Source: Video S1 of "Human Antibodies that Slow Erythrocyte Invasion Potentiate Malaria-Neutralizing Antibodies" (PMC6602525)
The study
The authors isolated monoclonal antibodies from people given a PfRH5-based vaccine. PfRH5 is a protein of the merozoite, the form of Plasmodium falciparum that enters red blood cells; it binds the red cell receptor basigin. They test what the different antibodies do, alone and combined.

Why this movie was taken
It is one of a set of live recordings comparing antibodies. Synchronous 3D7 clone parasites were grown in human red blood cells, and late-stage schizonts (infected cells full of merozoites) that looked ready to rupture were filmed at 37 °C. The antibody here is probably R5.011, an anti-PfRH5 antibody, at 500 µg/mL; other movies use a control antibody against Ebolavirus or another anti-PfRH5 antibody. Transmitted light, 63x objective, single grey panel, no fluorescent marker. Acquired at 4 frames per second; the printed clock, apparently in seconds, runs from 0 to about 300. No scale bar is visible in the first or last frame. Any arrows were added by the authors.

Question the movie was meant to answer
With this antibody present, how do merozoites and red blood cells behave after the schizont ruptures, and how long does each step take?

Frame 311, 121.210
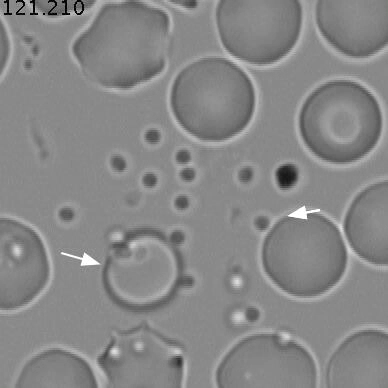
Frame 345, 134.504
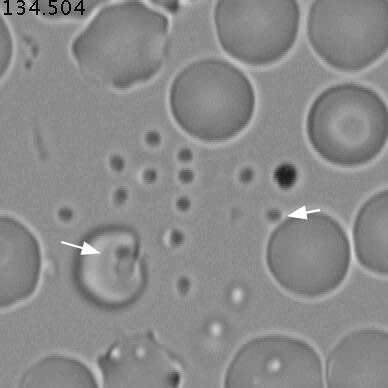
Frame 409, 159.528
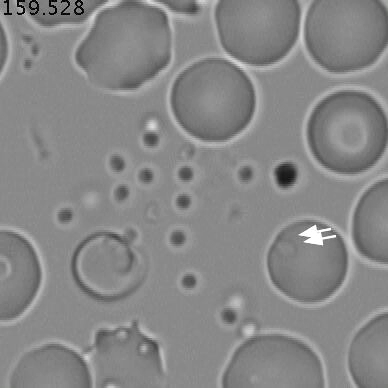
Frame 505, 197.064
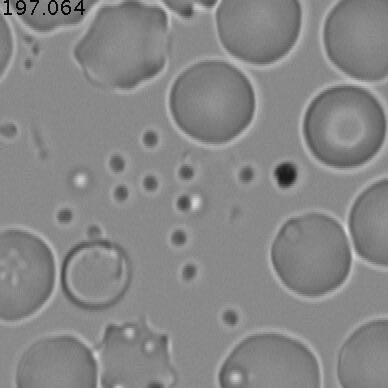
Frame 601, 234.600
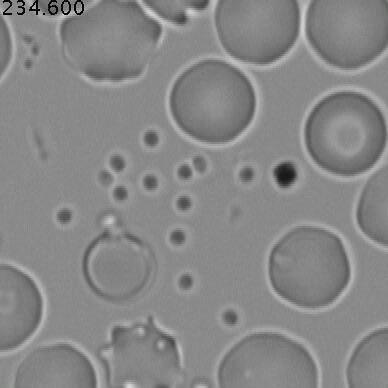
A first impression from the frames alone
A large inner pocket forms beneath attached merozoites, becomes a curled fold, then largely disappears without the cell regaining its size. Frames: near 134-138 s the side with merozoites holds a complex, compartmented hollow. At 145 s it looks like an elongated pocket just inside the rim, with two bodies outside. At 154-171 s it is a hook-shaped line curling inward from the rim. It shortens by 180-223 s and is indistinct by about 235 s. The cell stays small. Inference: if the pocket stored the membrane missing from the outline, opening it should let the cell re-expand, so the membrane may have sealed off inside or been shed. A parasite could have been taken in here, or an over-sized invagination may have failed. The notes treat the infold as a persistent detail rather than as a structure with its own life history.

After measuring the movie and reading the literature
A red-cell membrane fold that hides and returns
In one red blood cell attacked by malaria parasites, an inward fold of the surface faded, came back strongly and faded again as an attached parasite changed in focus, so its first disappearance was not a permanent loss, and the cell's smaller outline does not by itself show lost membrane.

What cannot be tested comes first: the movie has one focal plane and no membrane marker, so whether the pocket was open, sealed or shed, and why it formed, is untested. Everything below concerns one cell.

The first arrowed red cell is attacked from about 23 s, turns on edge, and later settles into a smaller, rounder shape. The structure the first reader noticed is real. Dark bodies sit in a rim notch by f297-327; a compartmented hollow lies beneath them at f333-365; it becomes a closed elongated outline at f369-379 and then a hook continuous with the rim.

Its proposed life history is not supported as written. Hook darkness was 17.9 at f383-440, 5.4 at f445-484, 17.7 again at f487-511, 2.7 at f515-560 and 7.9 at f563-580; the opposite side of the same cell stayed at 2.6-4.7. The first disappearance was therefore not a permanent loss. The hook is dark when the attached merozoite is near focus (Spearman -0.67 overall, -0.52 after f445), while free merozoites on the glass keep constant contrast, so the stage did not drift. Against a simple focus account, rim sharpness does not follow the hook after f445. Local tilt, or a merozoite that moves the fold, both fit. Neither is shown, and neighbouring frames are not independent. After f580 the hook does not come back, so real relaxation probably also occurred.

The size argument is weak. The radius ratio is about 0.81. With textbook red-cell values, a full-membrane sphere would give 0.84 and a volume-preserving one 0.71, so the outline fits anything from little missing membrane to a dimple holding about a quarter of it. Failure to re-expand does not show sealing or shedding. A control-antibody cell also rounds up, with a parasite visible inside and no hook.

The authors mark this cell as successfully invaded, with the arrow ending at f353. I saw no clear parasite inside it, whereas the second arrowed cell shows one; success here is not verified from the pixels.

The hook appears in 1 of 2 white-arrowed cells in this movie and in 0 of 2 other movies. The source paper plots invasion times and does not discuss the fold in the text, figures and supplement checked. The nearest work reports immediate rounding, membrane transfer to the vacuole and inward membrane protrusions at blocked entry sites; another reports unsealed pores and ejected merozoites. What remains new is a description of one wide, reversible-looking fold. Its most likely reading is an ordinary dimple seen obliquely; a long-lived failed invagination stays possible.

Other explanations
1. Over-sized invagination or failed entry that truly relaxes, perhaps pulled open and shut by the attached merozoite (about 25%). FOR: elongated closed outline at f369-379; no clear ring; rim focus independent of the hook; merozoites still attached late. AGAINST: scored as success by the authors; returns at full strength. 2. Pocket sealed inside or membrane shed (about 7%). FOR: no re-expansion. AGAINST: no internal vesicle or shed body noticed; fold continuous with the rim when visible; size does not require loss. 3. Parasite-induced internal membrane protrusion, as with cytochalasin D (about 5%). FOR: curls in from the entry site. AGAINST: much wider at first than a tether; no label. 4. Lysis to a ghost (about 3%). FOR: rounding. AGAINST: interior still darker than background, -5.4 after and -2.6 before, although focus confounds this.

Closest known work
Nearest: PMC8206130 (opened). Lattice light-sheet imaging shows red-cell area falling as the vacuole forms, reduced volume rising at once (more spherical), and, with cytochalasin D, membrane protrusions from the attempted entry site into the cell. Same: rounding and internal membrane at the entry site. Differs: labelled 3D data, other inhibitor. PMC7644091 (opened): unsealed invasion pores, a merozoite swirling in the invagination, ejected merozoites staying attached. Differs: ejection not tracked here. PMC10529537 (opened): anti-PfRH5/CyRPA imaging, spherical spiky cells, regressed merozoites; re-examined the R5.011 videos for pseudo-rings, no fold in the passages read. PMC4344246 (opened): deformation scores, embedded merozoites that fail. PMC7723409 (opened): failed sealing and lysis. LEFT AS NEW: only the description of a wide curled fold that fades and returns, in 1 cell with R5.011.

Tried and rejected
Went against my reading or failed: rim depth does not follow the hook after f445, so whole-cell defocus is rejected as the cause; the first automatic merozoite measure gave only -0.33 and was replaced by a blob measure giving -0.52, a choice made after seeing the first; hook index on a normal neighbour failed as negative control because flat-cell shading saturates it, so the opposite sector was used. Interior brightness as a haemoglobin measure: confounded by focus, and the neighbour gave -10.8 to -12.1 in the same call (29), so levels are not comparable between cells. mmc3 radius fits unstable against touching cells (40-45 px before, 35.5-38.5 after): its rounding rests on visual inspection. Literature searches found no direct match for the curled pocket, which is not proof of absence.

